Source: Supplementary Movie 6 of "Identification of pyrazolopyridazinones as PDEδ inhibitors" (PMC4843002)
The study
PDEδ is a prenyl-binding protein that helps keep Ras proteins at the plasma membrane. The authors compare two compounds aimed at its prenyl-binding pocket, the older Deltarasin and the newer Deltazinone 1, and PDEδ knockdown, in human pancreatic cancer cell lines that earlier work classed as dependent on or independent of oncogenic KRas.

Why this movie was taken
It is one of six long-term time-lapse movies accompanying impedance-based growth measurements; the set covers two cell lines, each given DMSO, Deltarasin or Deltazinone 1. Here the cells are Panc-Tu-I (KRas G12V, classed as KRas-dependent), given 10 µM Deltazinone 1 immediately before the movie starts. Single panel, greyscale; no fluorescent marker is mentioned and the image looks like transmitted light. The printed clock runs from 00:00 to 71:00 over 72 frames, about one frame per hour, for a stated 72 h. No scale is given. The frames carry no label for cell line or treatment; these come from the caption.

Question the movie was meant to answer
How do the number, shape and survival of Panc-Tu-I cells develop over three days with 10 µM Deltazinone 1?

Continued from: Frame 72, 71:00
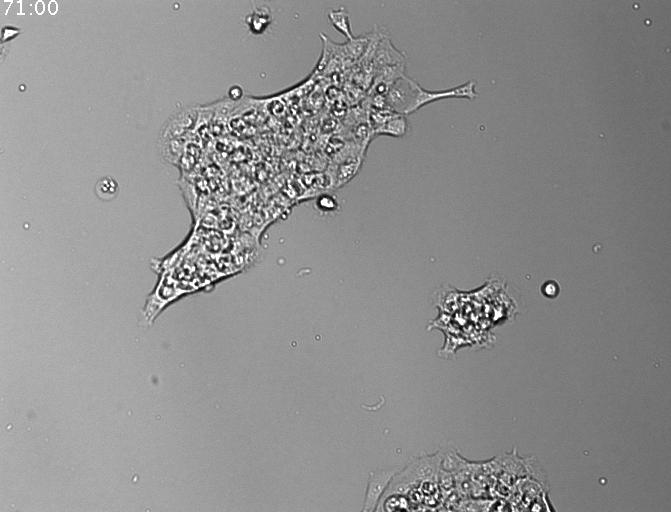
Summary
KRas G12V drives growth signalling from the plasma membrane, and PDEδ helps return stray KRas there. Deltazinone 1 occupies PDEδ's prenyl pocket and should weaken this supply, but the movie shows only the consequences for Panc-Tu-I cells. PDEδ also carries other farnesylated proteins, such as Rheb and INPP5E [PMC5512577], so an effect need not run through KRas alone.

The cells behave as contractile epithelial islands, balancing actomyosin pull against junctions and substrate adhesion. Early on they recover readily: the right island collapses at 04:00 and respreads by 07:00, as a small DMSO island also does. Cells divide, with metaphase-like bars, pairs and rapid flattening from 05:00 to about 55 h. The upper left group fuses with the large island by 31:00. The islands wholly in view gain about a fifth in area by 40:00.

From about 43–48 h contraction wins. The top-edge cells never visibly respread, the lower-left lobe draws into a stalk by 62:00, and the right island condenses at 68:00 with only ragged recovery. A few cells stay round for 9 to more than 20 hours, beyond ordinary mitosis. Bodies are extruded at 66:00 and 69:00, suggesting scattered death. Area falls by about a third between 48:00 and 71:00, ending about a quarter below the start, although most cells remain attached.

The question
The movie answers partly. Survival is clearest: most cells remain adherent at 71:00, and probable death is local. In the companion movie with 5 µM Deltarasin, Panc-Tu-I islands are mostly rounded, blebbing clumps by 53:00, so 10 µM Deltazinone 1 is far less destructive. Shape changes from broad, thin sheets (00:00, 07:00) to compact, thick-looking islands with taut edges (57:00, 71:00); DMSO cells stay flat. Number is least certain. Divisions are seen at 05:00, 28:00–30:00 and 49:00–50:00, yet area expands only modestly to 40 h and then falls, while DMSO cells go from about a fifth to about two thirds of the field. This fits restrained net growth without mass killing. Compaction, cell loss and movement out of the field prevent equating area with number, and there is one field per condition.

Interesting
1. Islands expand, then shrink despite apparent divisions (compare 00:00, 40:00 and 71:00), while DMSO cover only rises. Contractility may increase or substrate adhesion weaken, so area could underestimate cell number; impedance, which also senses adhesion, could be affected too. The reversal is clear, its cause uncertain. Count labelled nuclei alongside area and impedance, and test myosin or ROCK inhibition.

2. The right island recovers fully from collapse by 07:00 but only partly after 68:00. Adhesive reserve may decline through drug action, ageing medium or cell damage. Confidence is moderate, as this is one island and filming ends three hours later. Film longer, replace medium or wash out the compound, and image paxillin and a caspase reporter.

3. Dark-rimmed, granular compartments multiply from about 44 h. Image texture inside the islands rises about 2.7-fold over the movie but only about 15% in DMSO, so this goes with the treatment rather than culture age. They could be vacuoles, macropinosomes (upregulated in KRAS-mutant cells, PMC6265907), or simply thicker cells seen in transmitted light; confidence in their identity is low. Test with dextran uptake, LysoTracker and confocal height measurements, comparing DMSO and PDEδ knockdown.

